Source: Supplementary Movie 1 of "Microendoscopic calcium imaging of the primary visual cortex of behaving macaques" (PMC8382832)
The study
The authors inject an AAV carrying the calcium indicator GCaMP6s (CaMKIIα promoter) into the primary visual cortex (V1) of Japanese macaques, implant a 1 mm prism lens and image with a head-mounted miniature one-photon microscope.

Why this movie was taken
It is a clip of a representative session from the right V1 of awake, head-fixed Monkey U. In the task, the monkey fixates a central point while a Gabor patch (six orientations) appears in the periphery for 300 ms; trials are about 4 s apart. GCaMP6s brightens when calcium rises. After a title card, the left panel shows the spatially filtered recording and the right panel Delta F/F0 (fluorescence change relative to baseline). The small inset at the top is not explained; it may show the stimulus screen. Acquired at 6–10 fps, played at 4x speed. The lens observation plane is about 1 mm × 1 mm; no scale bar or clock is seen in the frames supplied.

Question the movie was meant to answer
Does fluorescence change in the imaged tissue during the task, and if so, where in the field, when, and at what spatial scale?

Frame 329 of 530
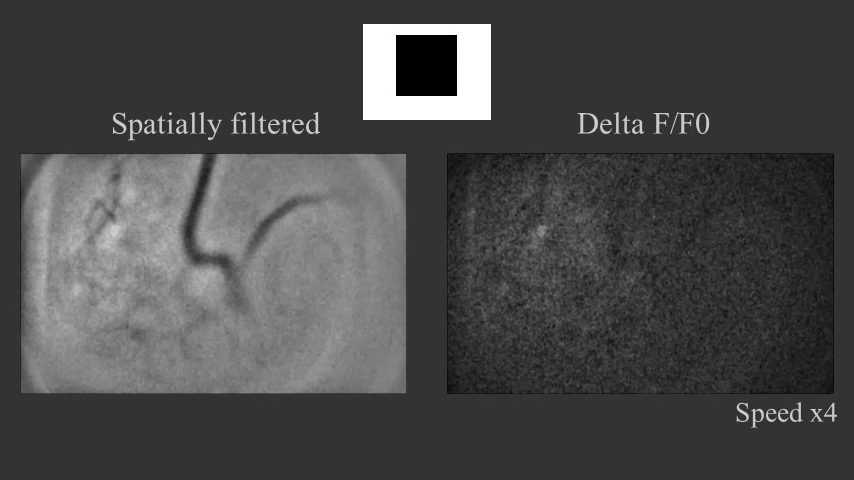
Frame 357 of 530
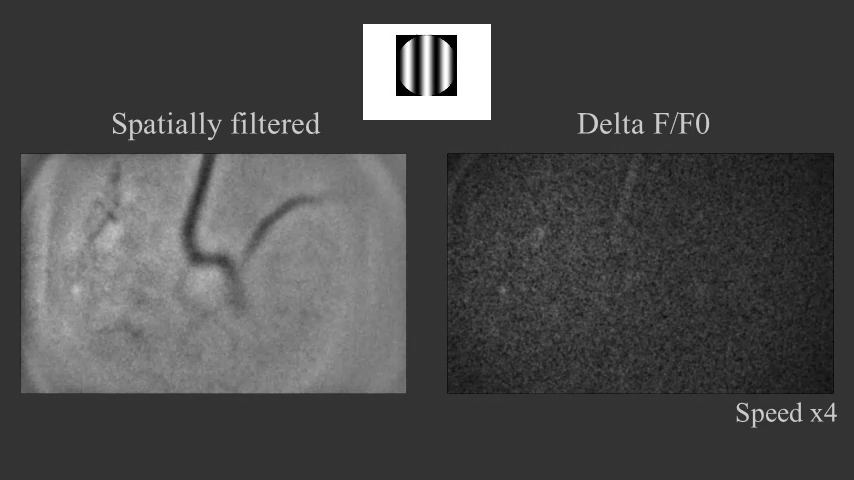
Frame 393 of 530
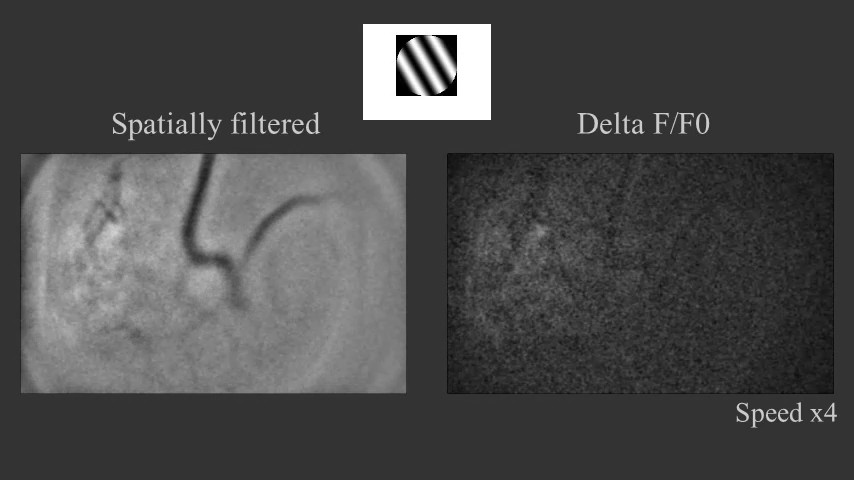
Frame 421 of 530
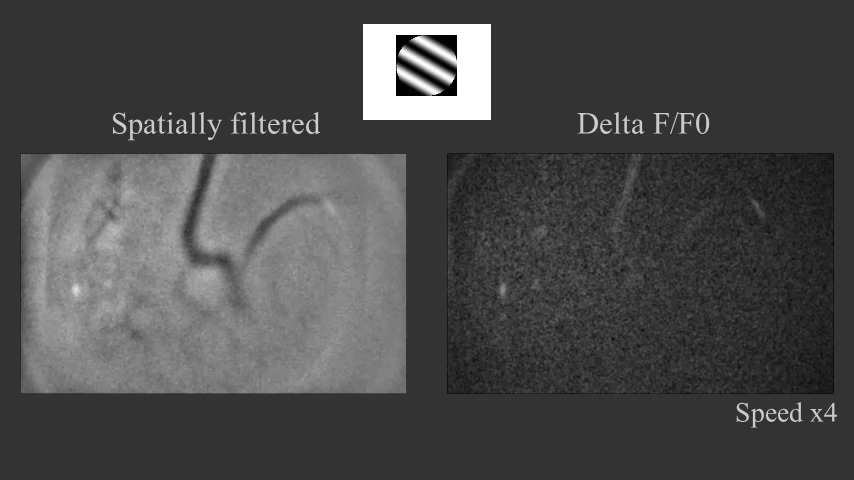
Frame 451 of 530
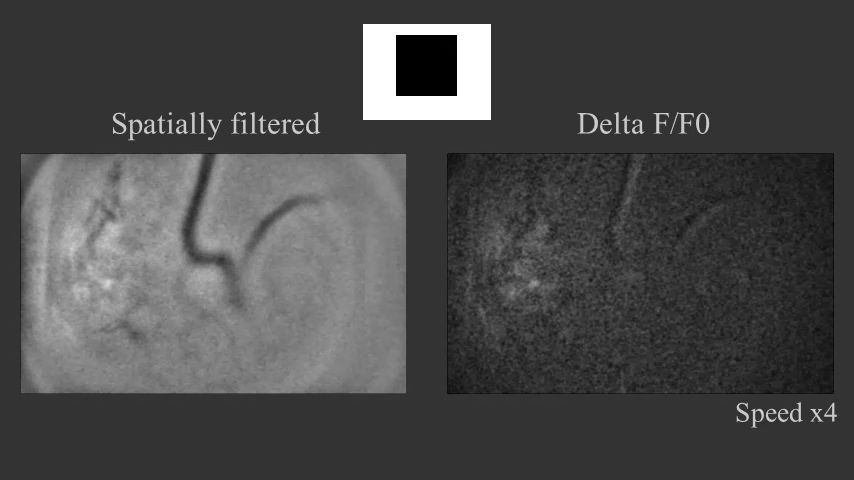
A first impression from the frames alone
As the compact site's responses shrink, the cell-sized site becomes a lasting bright point in the filtered recording. Seen: the cell-sized site is hard to pick out in the filtered view in most early frames. From about 347 it is a recurring bright point (347, 421, 423, 438, 468, 477, 485, 498, 517), often even when Delta F/F0 is low there. Over the same period the compact site looks duller and its evoked responses become small. The notes record the decline and the bright point separately, but not this opposite change. Inference: slow axial drift could bring one cell into focus while defocusing the other, so the apparent adaptation would be partly optical. Alternatively, the cell could carry rising resting calcium from repeated firing while the visually driven population adapts or attention falls.

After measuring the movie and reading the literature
Bright cell is repeated flashes, not focus drift
In this one movie of monkey visual cortex, a cell looks lastingly bright late on because it brightens in nine abrupt, slowly fading steps that begin to overlap, while a nearby spot stops responding to the last four stimuli; the measured sharpness shows no lasting focus change.

Some deciding tests cannot be run: there is no focus stack, eye position, trial outcome or longer recording. Everything below concerns one cell and one compact site in one movie.

The first reader saw one bright spot become lasting while a stimulus-driven spot faded, and suspected slow focus drift. The brightening and the loss of response are both in the pixels. Focus is very unlikely to be the cause, and the brightening is not fully lasting.

The cell-sized site is almost never bright before frame 126 and nearly always above its early level after 329. Its time course is nine abrupt rises with slow decays, three by frame 320 and six after; 0 of 148 control positions shows six or more. Such a shape is expected of GCaMP6s after spike bursts (established knowledge). Late rises usually arrive before the last has faded. In one of six late intervals it does fade: at 460-463 it is back at its early level, then jumps again. In the other five it stays raised, so a slower rise of resting calcium is not fully excluded. Nor is it bright while Delta F/F0 is low; the panels agree at r = 0.98.

The compact site loses its stimulus response: presentations 2-10 raise it by 9.4 grey levels, the last four by 0.8. The halo falls in proportion, and all four orientation-matched pairs fall. Its resting brightness hardly changes. Smooth adaptation fits poorly, since the first presentation also failed, though the downward trend is significant (p = 0.025).

Fine detail in five of five vessel regions is as sharp in the last hundred frames as in the first, by a measure that detects one-pixel blur; small mid-movie dips recover. Well-fitted cell widths agree early and late. No step coincides with unusual image shift, and there are no repeated or spliced frames.

The source paper holds most of the answer. Both sites are its example ROIs, dark blue and cyan in Fig. 5a, traced in Fig. 5b, and both match stimulus-responsive markers in Fig. 6a. It does not comment on the late contrast.

Two measurements speak against calling the changes unrelated: cell and compact site are anticorrelated late (-0.52), and this survives detrending (-0.54). Early it is weak (-0.23, p = 0.07), and nine steps give few independent samples. The change in step rate is not significant (p = 0.12).

What remains is a probably ordinary coincidence: a cell active late in a clip of about 83 seconds (assuming 6 fps) while the local driven response is weak for four trials. Shared slow variability and neurons that do not follow their neighbours are known in macaque V1. The cause here is untested.

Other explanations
(a) Slow axial drift: about 0.04. Against: fine-to-coarse sharpness of 5 of 5 fixed regions is nearly equal in the first and last 100 frames (0.334/0.340, 0.263/0.264, 0.289/0.290, 0.0895/0.0894, 0.1424/0.1430), while an imposed 1 px blur lowers it by 5-20%; early-late static correlation 0.97; halo and compact site fall together; steps are abrupt. For: small mid-movie dips (for example 0.263 to 0.232 in one region at frames 231-330), in the block with fewest quiet frames (28), recovering by the end. The control is lateral blur, not true defocus.

(b) Rising resting calcium in the cell: about 0.1. For: raised lows in 5 of 6 late intervals. Against: full return at 460-463; decays of 14-36 frames are long enough to overlap.

(c) Adaptation of the driven population: about 0.25. For: Spearman -0.56, p = 0.025. Against: presentation 1 also failed; Fig. 5b shows this ROI responding variably over 30 stimuli without lasting loss, though the clip could not be aligned to it.

(d) True opposition of cell and population: about 0.15. For: r = -0.34 overall (detrended -0.38), late -0.52 (detrended -0.54); no circular shift was as negative. Against: early detrended r = -0.23, p = 0.07; change-to-change r -0.16 overall, -0.36 late; one cell, 9 steps, so shifts are far from independent.

(e) Orientation tuning alone: about 0.03; 4 of 4 matched pairs fall.

(f) Bleaching: little support; resting contrast fell about 1 unit, the evoked signal about 90%.

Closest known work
Nearest: PMC8382832 (opened, source). Same two ROIs and same kinds of trace. Left as new: only the late coincidence in this clip (one cell raised while 4 of 4 last presentations evoke little), which is unremarked.

PMC6037755 (opened in passages): macaque V1 electrophysiology; fluctuations of attentional state produce correlated variability at long timescales. Same: shared changes across trials. Differs: spikes, controlled behaviour, many units.

PMC13171287 (opened in passages): macaque V1 and V4 neurons range from strongly to weakly coupled to the local population. Same: a neuron not following its neighbours is ordinary. Differs: laminar electrodes.

PMC6448874 (opened in passages): one-photon miniscope versus two-photon in mouse V1, with out-of-focus contamination. PMC4956408 (opened in passages; searched terms occurred only in its references): widefield GCaMP in macaque V1.

PMC7927916, PMC7318612 (abstracts only): local cortical-state fluctuations; axial-motion artefacts.

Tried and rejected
Focus drift: vessel sharpness with blur control, spot width. Lateral motion: registration recovered an imposed 0.5/-0.3 px shift; cell correlation with shift -0.27 to 0.00; no excess shift at 9 of 9 steps. Cell brightness did correlate with vessel/tissue contrast at -0.42, -0.36 and -0.18; contrast follows the evoked response, so this is probably the same anticorrelation, but it is not separately explained. Repeated or spliced frames: frame-to-frame difference 3.6-4.9, median 4.3, no repeats or jumps. Display scaling: remote region steady at 131.3-132.4. Chance steps: 148 control positions. Tuning: matched orientations. Alignment to Fig. 5b failed. A first registration script failed on a library argument.

